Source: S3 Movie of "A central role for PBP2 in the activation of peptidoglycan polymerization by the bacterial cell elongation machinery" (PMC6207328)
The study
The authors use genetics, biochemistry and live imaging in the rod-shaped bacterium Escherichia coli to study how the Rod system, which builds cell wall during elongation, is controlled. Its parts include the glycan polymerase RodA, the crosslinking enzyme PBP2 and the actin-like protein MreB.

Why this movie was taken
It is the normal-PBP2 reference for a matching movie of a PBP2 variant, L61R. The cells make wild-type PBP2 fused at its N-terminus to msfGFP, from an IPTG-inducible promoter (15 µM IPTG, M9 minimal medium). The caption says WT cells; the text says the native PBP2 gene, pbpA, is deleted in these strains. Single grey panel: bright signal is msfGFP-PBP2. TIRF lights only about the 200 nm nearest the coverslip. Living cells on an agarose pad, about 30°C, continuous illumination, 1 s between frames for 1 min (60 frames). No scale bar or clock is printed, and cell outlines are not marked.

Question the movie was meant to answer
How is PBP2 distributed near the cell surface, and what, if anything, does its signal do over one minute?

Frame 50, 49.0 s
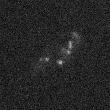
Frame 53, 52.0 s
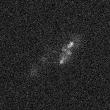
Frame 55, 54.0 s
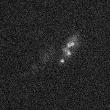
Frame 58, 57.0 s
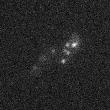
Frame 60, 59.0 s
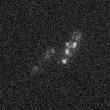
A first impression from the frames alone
A second PBP2 focus may follow the first along the same lane, so the apparent reversal at 54 s could be a hand-over. Seen in frames: a faint spot appears near 50 s at almost the place where the earlier traveller entered at about 35 s. A spot in that lane is clearer at 52-53 s, lies further across at 54 and 57 s, and the lane holds one bright focus still further across at 59 s. Meanwhile the original traveller sits near the far side and dims. Inference: the notes read this as a traveller turning back, but a follower moving in the original direction while the leader fades fits at least as well, since two spots coexist at 53-57 s. The spacing shrinks from roughly 0.4 µm to 0.2 µm if rods are 1 µm wide. Rod complexes are known to move independently around the circumference. Re-use of one lane about 15 s later would suggest a lasting track: a long or second MreB filament, two PBP2 molecules on one filament, or wall structure guiding later complexes. Chance is possible with one example.

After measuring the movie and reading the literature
Second enzyme spot appears; leader probably still reverses
In one living E. coli cell, a second, dimmer spot of the wall-building enzyme PBP2 appears behind a moving one, but the measurements favour the first spot itself turning back rather than being replaced by the second.

Limits first: this is one event in one cell, and MreB was not labelled. The test between hand-over and reversal favours reversal but less strongly than a clean reversal would.

The Rod system moves around the short circumference of E. coli as it inserts wall. The first reader saw a PBP2 focus cross a cell and seem to turn back at 54 s, and proposed that a second focus following in the same lane took over as the first faded.

The second focus is there. Fits of all spots find a dim peak near the leader's entry point from f50, coexisting with it to f59 except at f56. Adding it improves the fit by more than 40 BIC units in 7 of 10 frames, against 2.2% of trials in haze; before f50 there is no gain. It flashes at f54, so it may be one dim complex or two brief binding events.

The hand-over is not supported. The bright spot crosses at 0.40 px/s and returns at 0.37 px/s. At f59 the follower is still a separate peak 3.4 px behind, and a parked leader fits to zero. With equal parameters, reversal beats hand-over by 138 units. Synthetic hand-overs gave -257 and -273 and synthetic reversals 478 and 385, so the test can tell them apart, but the real score is intermediate. Frame 60 alone allows two blended peaks. Neighbouring spots keep moving the other way, which excludes drift.

A lasting track also finds no support. In four PBP2 cells of two movies, same-direction re-use was 0 of 24 pairs for bright foci, and 6 of 100, 2 of 67 and 2 of 39 with trackers sensitive enough to see this follower, at or below chance. MreB movie S1 shows a weak excess (14 vs 10, p 0.05-0.11), S2 none. Rare re-use stays open.

Turn-backs were flagged in 5 of 22 long PBP2 tracks, but re-checking leaves some open to replacement at the cell edge.

The source paper, in the text searched and Fig 6C, shows only straight 16 s runs. Reversals are frequent in B. subtilis (PMC11208587), although an earlier MreB study found them very rare (PMC5467245). Moving, immobile and diffusing PBP2 are known in E. coli (PMC7089770).

Verdict: a real second focus and a probable reversal, seen once. Why it turned is untested; a tug-of-war between two complexes cannot be excluded. Two-colour MreB and PBP2 imaging of many turns would decide.

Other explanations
1. Hand-over (the proposal). FOR: two spots coexist; f60 can be two peaks; constrained fit allows a fading leader. AGAINST: reversal preferred by 138-141, while synthetic hand-overs score -257 to -273; no parked leader at f59; C still behind at f59. About 13%.
2. Lasting track or lane re-use. FOR: C enters within ~1 px of B's entry; weak S1 MreB excess (p 0.05-0.11). AGAINST: PBP2 re-use 0 of 24, and 2-6 of 39-100 with a tracker that sees C, at or below null. Two movies of PBP2 cannot exclude rare re-use. 6%.
3. C is haze or noise. FOR: f54 flash, f56 gap, 8% false positives at gain 19. AGAINST: 7 of 10 frames above gain 40 vs 2.2% in control. 10%.
4. Second complex provokes the reversal (tug-of-war or collision). FOR: C appears ~4 s before the turn. AGAINST: gap 5-6 px at the turn, C stalls; PMC11208587 argues against collision. Needs several events and two colours; not testable here. 7%.
5. Drift or rolling: neighbours move the other way. 2%.
Rivals are not all mutually exclusive.

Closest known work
Nearest: PMC11208587 (passages read): B. subtilis elongasomes around the whole circumference reverse and pause frequently; explained by tug-of-war between two opposed synthases on one MreB filament. Same: reversal of a running complex. Differs: species, vertical imaging; argues against collision.
PMC7089770 (passages read): E. coli PBP2 moves persistently, is immobile, or diffuses, with switches between moving and immobile. Same: accounts for a new focus that appears and stays still. Differs: passages read do not mention reversal or lane re-use.
PMC5467245 (passages read): crossover, pause and reversal of MreB patches reported before; in 312 kymograph traces <2% pauses, arguably one reversal, 7% crossings. This disputes that reversal is common.
Left as new: only one probable reversal of an msfGFP-PBP2 focus in E. coli with a second focus nearby.
Abstracts only: PMC7468405, PMC13327600, PMC5854468.

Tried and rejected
- First lane test failed on the main movie because its two cells merged; repeated with cells split by hand and with lower thresholds that detect C.
- Of the 5 flagged turn-backs, a re-check shows a continuous path for main left f20 (but dim at the edge, so replacement is possible) and a small turn in S4 left f29. The turn at f38 has a 2.3 px jump and two spots were fitted there, so it may be a hand-over. The S4 right f27 query appears to have returned another track, so that one was not re-checked. None is used as proof of reversal.
- Reversal flags in dense MreB movies may be linking errors; not used.
- Reference speck centroid became noisy; neighbours were used for drift.

